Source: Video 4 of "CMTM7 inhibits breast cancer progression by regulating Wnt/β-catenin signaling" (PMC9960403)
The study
The authors raise or lower CMTM7, a MARVEL transmembrane domain protein, in human breast cancer cell lines and test the effect on growth, migration, invasion and signalling, in culture and in mice.

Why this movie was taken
It belongs to the single-cell time-lapse migration assay. MDA-MB-231 cells (triple-negative breast cancer) were transfected with siCMTM7-2, one of two siRNAs against CMTM7 used in these movies; Video 3 is the control and Video 5 the second siRNA, siCMTM7-3. Cells in 24-well plates were imaged on a PerkinElmer Operetta CLS once an hour, 14 h in total. Single panel: cells are grey on black; what gives the grey signal is not stated. Coloured outlines, dots and lines with arrowheads appear to be the software's automatic cell detection and trajectories; the colours are not explained and probably only tell cells apart. Some grey objects have no outline. No clock or scale bar is visible.

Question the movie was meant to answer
How do individual MDA-MB-231 cells move, and how fast, when CMTM7 is targeted by siRNA?

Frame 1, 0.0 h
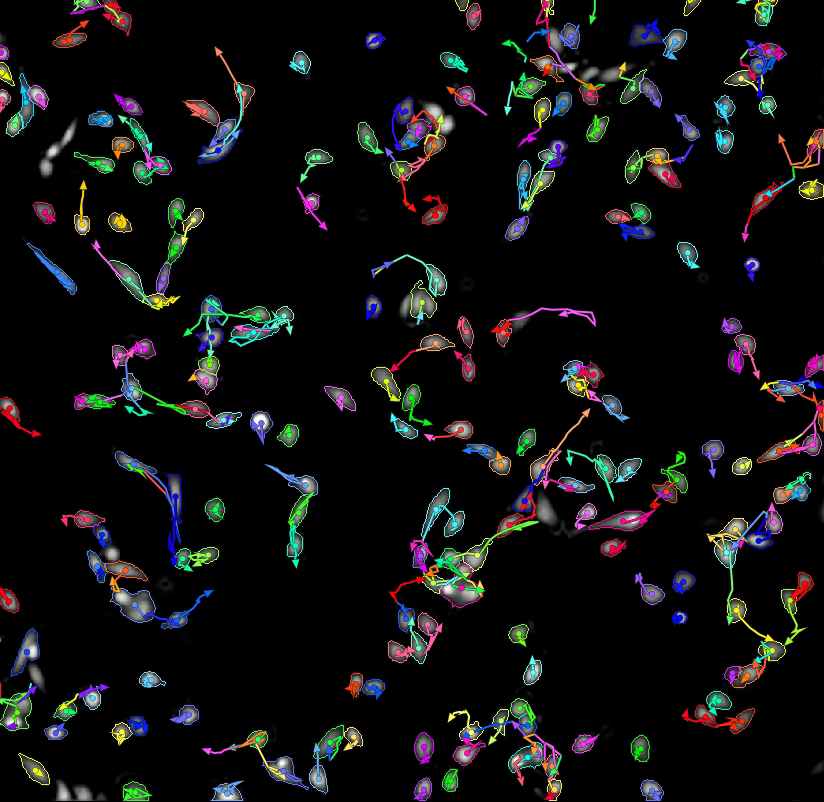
These are MDA-MB-231 cells, a mesenchymal-like breast cancer line that normally has little E-cadherin and so tends to migrate as individuals. Such a cell polarises, pushes out an actin-driven front, grips the substrate through integrins and pulls its rear in with myosin. siCMTM7-2 targets CMTM7, a four-pass membrane protein. In other cancer cells CMTM7 promotes EGFR internalisation, so its loss could prolong signals that drive motility. The experiment asks how far and how fast single cells travel under this siRNA; the frame itself cannot show how much protein remains.

At the start the cells are sparse, with open substrate around many of them, though some touch in loose strings and clumps. Their shapes are mixed: spindle-like cells, some strikingly long and thin, are probably polarised and spread along one axis, while compact oval cells may be less polarised. A few small, round, bright cells could be rounding for division, weakly attached or dying; a single frame cannot tell.

Trajectories are already drawn, so they probably come from tracking the whole run rather than from movement already seen. Long straight links between neighbours in clumps may be identity swaps, making isolated cells the safer guides to real migration.

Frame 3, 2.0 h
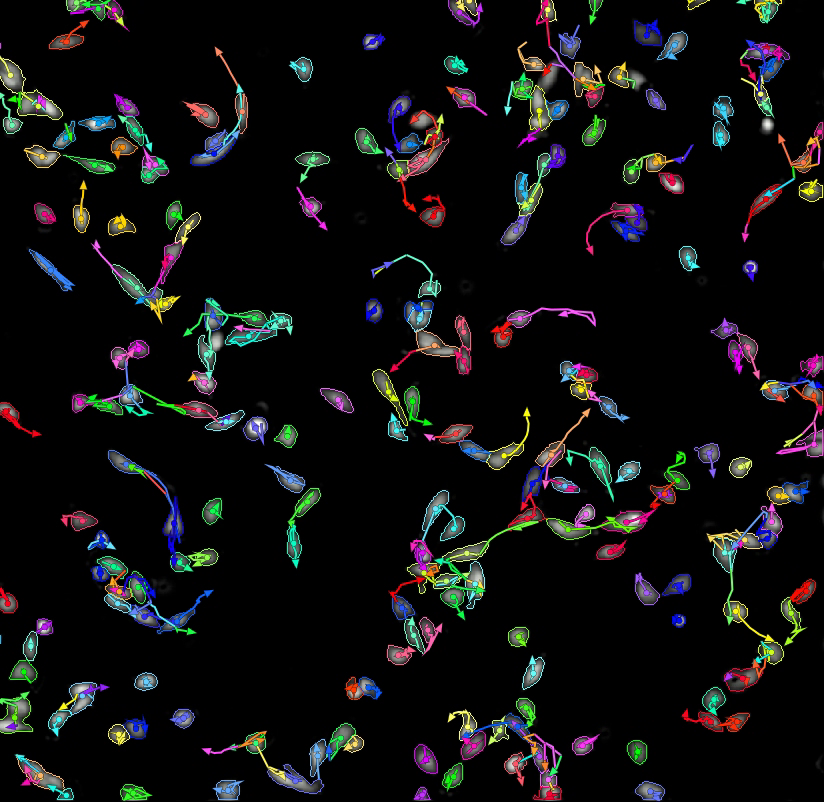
Most cells are crawling slowly, moving far less than a body length in two hours while repeatedly reshaping. Many isolated oval cells stay almost where they were, so they probably make protrusions and retract them without keeping one lasting front. In the central group, one cell stretches sideways until it touches a neighbour, and another lengthens toward cells below it. Such elongation fits actin pushing the front while rear adhesions hold, giving extension before net travel.

An isolated long spindle cell at the left is livelier: its body gathers near its upper end by 1 h, then stretches back along the same axis by 2 h. The brightest round cell, off the end of the left string, also shifts by about a cell length by 1 h and partly returns, so rounded does not mean stationary.

A bright, irregular patch in the central group becomes two adjacent outlined cells by 1 h. That could be a recent division, or overlapping cells spreading apart; the hourly interval cannot decide.

Two other isolated round, bright cells, near the right edge, stay round and in place. That makes ordinary mitosis less likely, and suggests weak attachment, stalled division or death.

Many trajectories still extend well ahead of their cells, supporting the whole-run reading.

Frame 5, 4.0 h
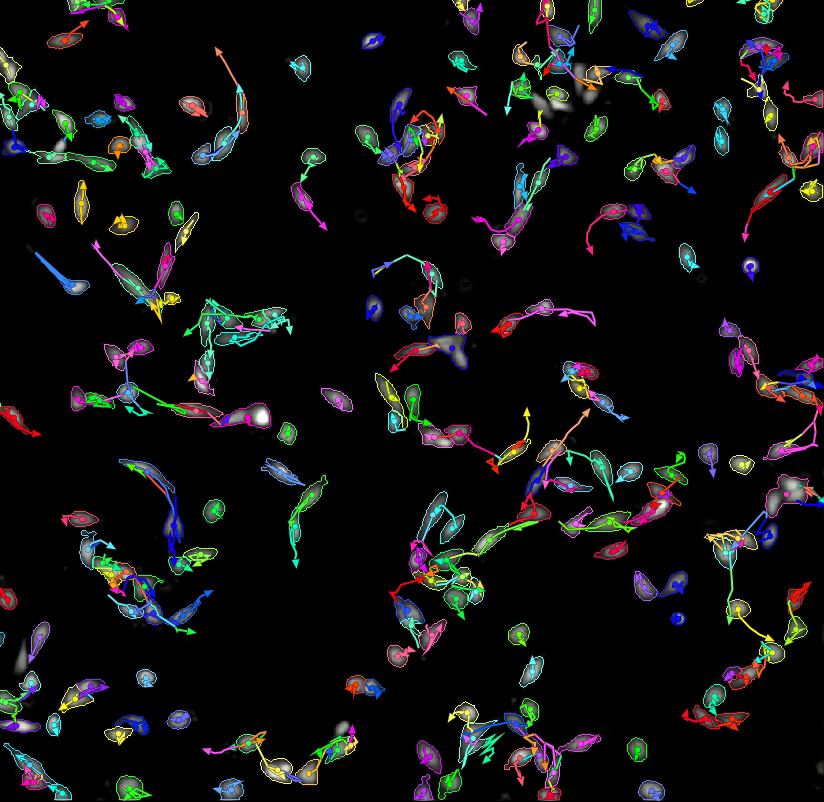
Some cells release one end and pull the body toward the other, but this does not always give travel. The isolated long spindle cell, whose body lay near its upper end at 1 h, shortens into a compact, brighter body at its opposite end by 3 h and stays there at 4 h. This collapse fits adhesion release plus actomyosin contraction; the brightening probably reflects a thicker cell. Having now occupied both ends of one axis, it may be reversing its polarity instead of advancing. By contrast, a cell right of the centre leaves the neighbour it was touching and crawls about a body length away between 2 and 4 h, a real step of migration.

In a central string, a gap opens between touching cells by 4 h as their bodies shift apart. Contact inhibition of locomotion could do this, as could chance retraction. Many isolated oval cells still barely move, so motility is uneven across the population.

Near the lower-left edge, a small round cell seems to spread into a spindle beside its neighbour, so rounding can probably be reversible. The two isolated round cells remain round after 4 h, strengthening the case against ordinary mitosis.

Elsewhere, touching cells share one outline, which is probably merged detection rather than cell fusion.

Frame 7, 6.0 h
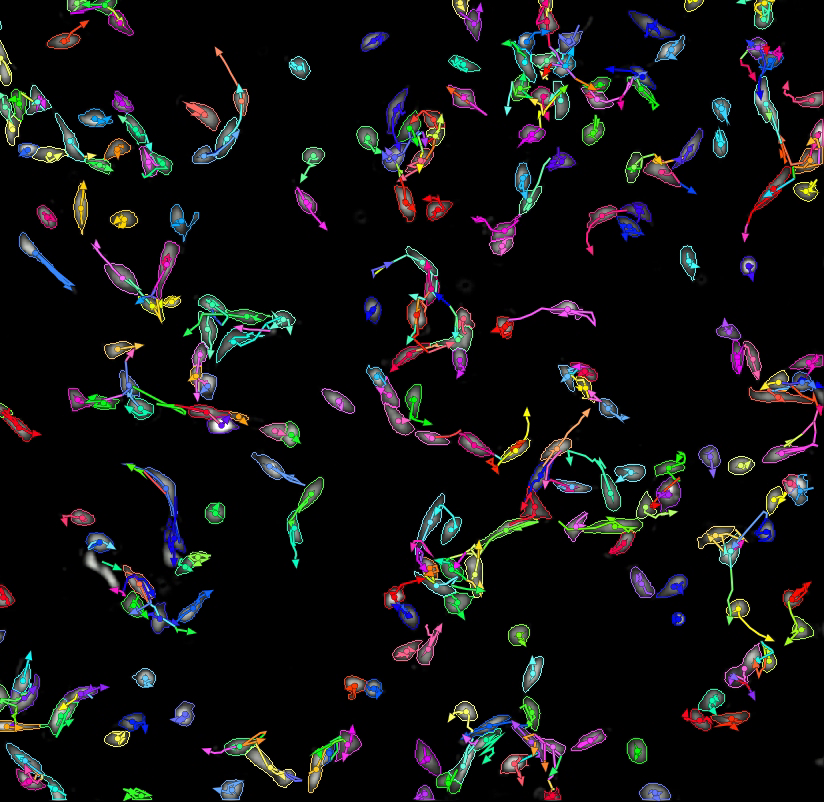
Persistence, more than the ability to move, seems to limit travel here: some cells shuttle along one axis. The isolated spindle cell that compacted at 4 h re-extends by 5 h, and by 6 h its bright bulk lies at the opposite end, with a tapering tail behind it. It has therefore returned to the end it occupied at 1 h, five hours earlier. Probably its front and rear exchanged roles, with Rac-driven protrusion and Rho-driven contraction switching ends; in MDA-MB-231 cells Rac1 and RhoA can form a bistable switch [PMC4802415].

Clumps are also rearranging. A bright compact cell at the end of the left string appears merged with the cell beside it at 5 h; by 6 h a bright body lies back against the string and a dimmer cell touches the oval one. Reversal after contact would fit, but identities are uncertain and division cannot be excluded.

Near the right edge, a clump under one outline resolves into separate cells, supporting merged detection over fusion. Many isolated oval cells and the two round ones barely move.

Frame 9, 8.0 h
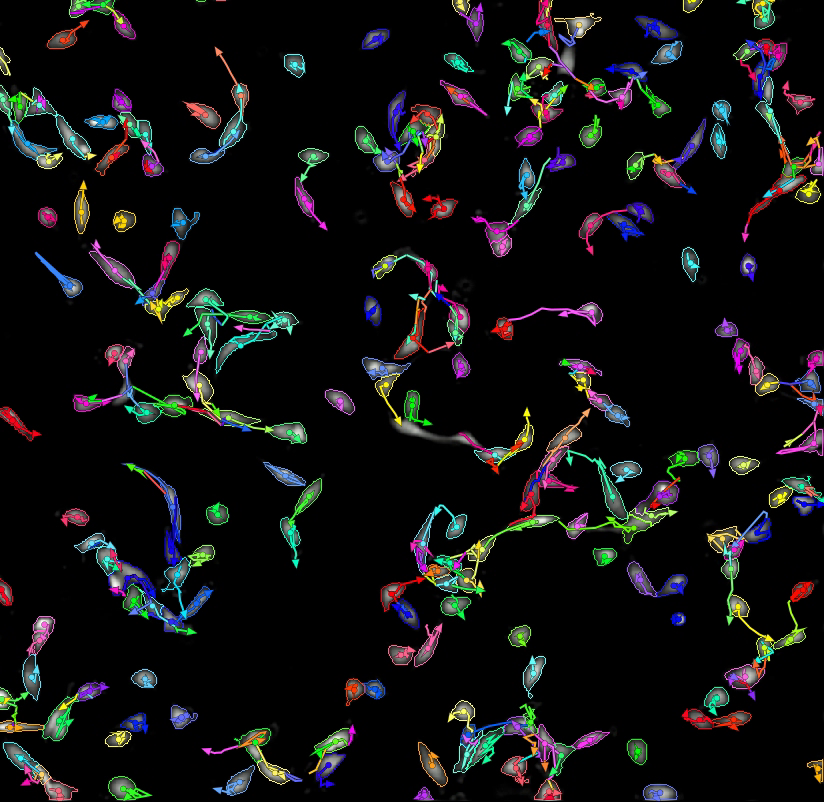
The spindle cell that had been swapping ends does it again: it pulls its bulk back at 7 h and by 8 h is compact at the end it occupied at 3–4 h, so a round trip takes roughly four to five hours. Alternating protrusion and contraction along a retained axis would give this, with almost no net travel. Another isolated cell, right of the centre, also lengthens and then shortens, but its body ends up further along, nearly three body lengths from its start, as in productive extension-contraction steps.

In the central string, one cell draws out into a long, thin process, its body at one end and its tail reaching a neighbour, probably because adhesions hold at both ends. It has no outline at 8 h, so tracking may miss this extreme extension. At the lower left, a cell stretches out of a clump at 7 h, and a bright cell lies beyond it at 8 h, suggesting dispersal, though division is possible.

The bright body against the left string moves about a cell length along it by 7 h, still bright. At 8 h a flatter oval cell lies just beyond, which suggests respreading while crawling, though its identity is not certain. Of the two isolated round cells, the upper one has begun to spread, covering roughly a third more area than at the start; it is therefore probably a slowly attaching cell and not a dead one. The lower one is unchanged.

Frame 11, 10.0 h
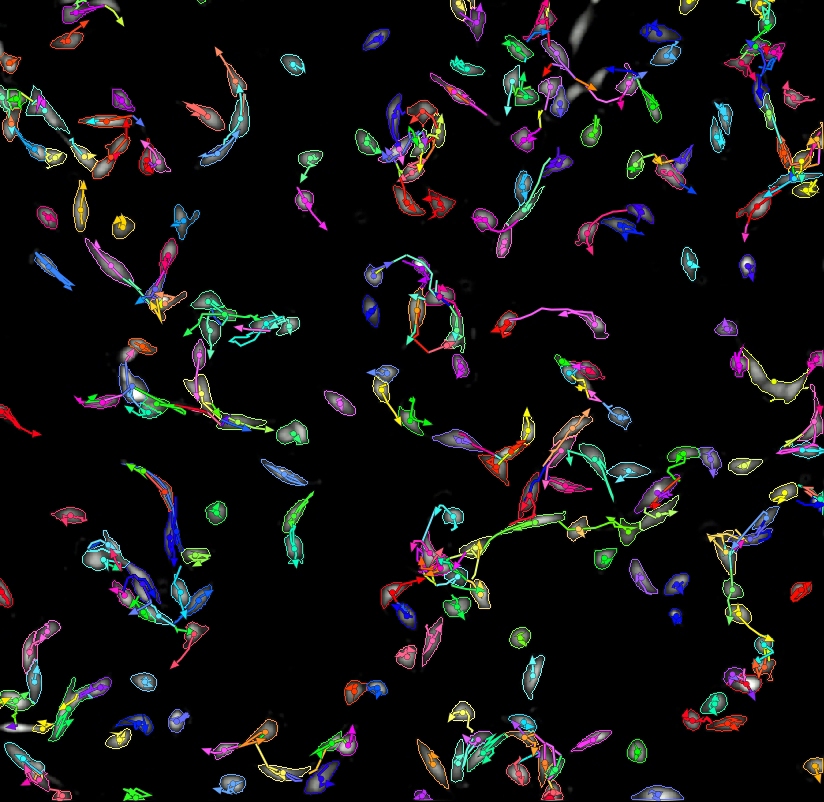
The long, stretched cell in the central string turns its extension into travel. At 9 h it is still thin, but its mass has moved toward the neighbour; by 10 h it is a short spindle against that neighbour. Its far end probably detached while the contact end held, letting myosin pull the body across, so contact here does not produce repulsion. It has an outline again once shortened, supporting a tracking failure during extreme stretch.

Nearby, what looked like one long cell at 8 h becomes two by 9 h: an oval body stays at the upper end and the lower body moves off to touch a neighbour. Two cells under one outline is the likely explanation. The shuttling isolated cell stretches at 9 h and by 10 h has drawn its tail in, with its body shifted back toward the upper end, so another reversal is under way.

At the lower left, a cell now sits just outside its clump, favouring dispersal. Near the right edge, touching cells become a curved mass under one outline, again probably merged detection. A compact bright spot appears in the left string by 10 h, further along the path taken by the earlier bright body; it could be the same cell rounding again, or overlap. Many isolated oval cells still barely move. The upper round cell keeps spreading and is now oval.

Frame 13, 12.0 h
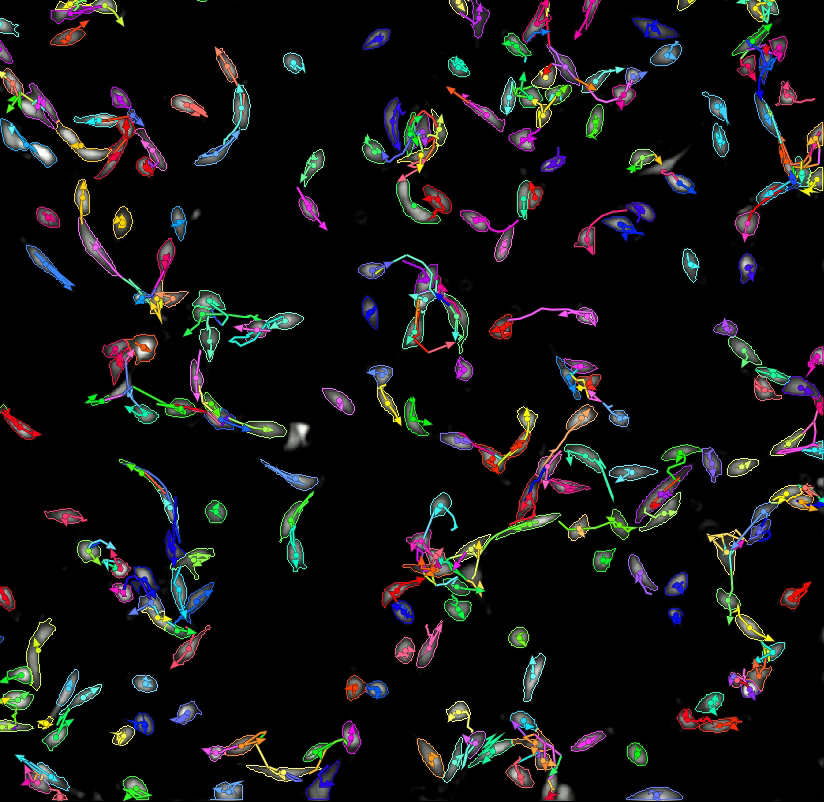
Cells in the crowded groups are still reshaping and pulling apart. At the lower left, the clump loosens into separate spindles with open substrate between them, strengthening the case for dispersal by crawling. Near the right edge, the curved mass resolves into individual cells by 11 h, again favouring merged detection over fusion.

The shuttling spindle cell is compact at its upper end at 11 h, the end it held at 1 and 6 h, and stretches out again by 12 h. Three visits about five hours apart make regular reversal more likely than chance, although hourly frames time it only roughly. In other work, MDA-MB-231 cells confined to two adhesive sites joined by a bridge also hop back and forth [PMC12392504]; whether this cell follows a feature of the substrate is unknown.

In the left string, the compact bright spot shifts along the string at 11 h and onto the cell at its upper end by 12 h, leaving flatter cells beside it. A rounded cell moving over its neighbours would fit, but successive rounding or division cannot be excluded.

At the right end of that string, an oval cell brightens, becomes angular and loses its outline. It has probably thickened by contraction; early mitosis or death is possible. Below it, an isolated spindle carries its body to one end with a thin tail behind, which suggests slow rear release.

Many isolated oval cells still barely move. The upper round cell has now spread to nearly twice its starting area, so its rounding was reversible.

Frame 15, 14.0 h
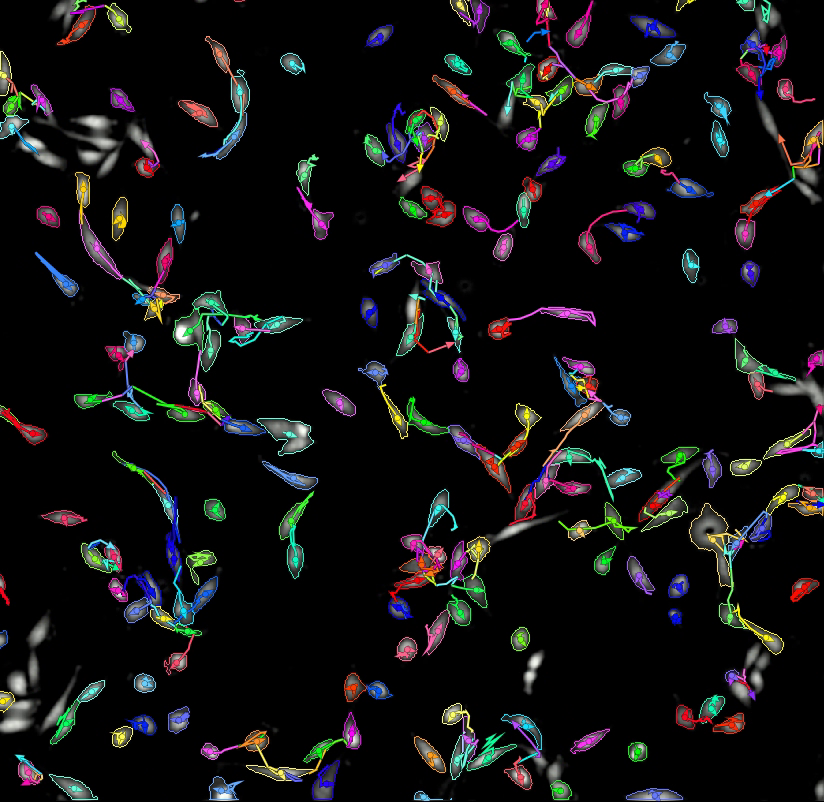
The population is dividing as well as crawling. In the lower centre, an isolated spindle cell rounds into a small bright ball at 13 h, and by 14 h two bright bodies lie end to end in its place. Its nearest neighbour is still there beside them, so it did not supply the second body, and mitotic rounding followed by division is the best reading. The software had followed the cell until 13 h but outlines neither body at 14 h, so a division can end a single-cell track.

The bright body from the left string crosses open substrate to touch a cell in the group above at 13 h, then lies against the next group by 14 h. It covers up to about a body length per hour, roughly ten times the typical isolated cell. That favours one rounded, weakly attached cell over successive roundings, though hourly sampling leaves its identity uncertain. The angular bright cell at the string's end stays put and does not divide, making mitosis less likely. The shuttling spindle is back at its lower end by 14 h.

Near the right edge, a cell spreads into a broad body with a dark centre. The centre coincides with a faint ring that was already fixed at that spot, so the cell has probably spread over debris; a vacuole is less likely.

Elongation has become commoner: about a fifth of isolated cells are now more than 2.5 times longer than wide, against about one in twenty at the start. Many oval cells still barely move. Several crowded cells lack outlines, so dense groups are undercounted.

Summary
These MDA-MB-231 cells crawl by repeating one cycle: they extend a process, hold on, release one end and contract. In other work this uses actin protrusion, integrin adhesion and myosin contraction, none of which is labelled here. Most cells reshape without travelling far. An isolated cell shifts by about a tenth of its length in a typical hour, and most isolated cells that could be followed throughout end within one body length of where they began.

One isolated spindle cell shuttles along its own axis: it lies at its upper end near 1, 6 and 11 h and at its lower end near 3–4, 8 and 14 h. Another, right of centre, moves about three body lengths by 8–10 h but by 14 h has gone partly back. In the central string, a cell stretched at 8 h pulls itself in beside a neighbour by 10 h. Clumps loosen and re-form, with dispersal at the lower left clear by 12 h. One cell that starts small and round slowly spreads. Between 13 and 14 h a nearly stationary cell rounds and probably divides. Isolated cells become more elongated over the run. Persistence, more than the ability to protrude, seems to limit travel.

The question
The movie answers the question partly. It shows how the cells move: individually, unevenly, by extension and contraction, with frequent reversals. Many isolated cells have a net displacement below one body length in 14 h, while a few move several. Speeds in micrometres cannot be read because there is no scale bar, and hourly sampling misses reversals. The tracks need caution: links between crowded neighbours may be identity swaps, and several groups lack outlines at 14 h.

Beside the companion control movie, isolated cells here take larger hourly steps (median about 30% and mean about 65% larger in image units), mostly because a minority moves far; the second siRNA gives almost the same values. Control cells look larger and sit more in tight colonies, and those that are isolated start out more elongated and do not elongate further, whereas both siRNA populations do. This agrees with faster movement after CMTM7 loss, and CMTM7 knockdown also increased migration and slowed EGFR internalisation in lung cancer cells [PMC4747392]. With one field per condition, different starting states and no measure of knockdown in these movies, it does not establish the effect or its cause.

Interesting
1. A nearly stationary cell probably divides (13–14 h). If so, low motility here does not simply mean poor health. I am fairly confident of the division and unsure how general it is. Nuclear and cell-cycle reporters with long tracking would test whether motility varies with cycle stage.

2. A spindle cell swaps ends with a round trip of about five hours, through nearly three cycles (1–14 h). Front and rear may compete along a retained axis. In other work, MDA-MB-231 cells on paired adhesive sites hop persistently back and forth [PMC12392504], and Rac1 and RhoA can form a bistable switch in this line [PMC4802415]. I am confident of the reversals and fairly confident of their regularity in this one cell, but not that they depend on CMTM7. Imaging every few minutes with Rac and Rho biosensors, in control and knockdown cells, would test this.

3. A bright, rounded body seems to leave the left string and reach the groups above (10–14 h), covering up to a body length per hour. A bright round cell at the string's other end (0–7 h) may be the same cell, crawling the length of the string. It could be amoeboid movement, or a weakly attached or dying cell drifting; repeated contact with neighbours and a possible respreading at 8 h argue somewhat against death. My confidence is low, since its identity between hours is uncertain. Faster imaging with a death dye, an adhesion marker and ROCK inhibition would separate these.

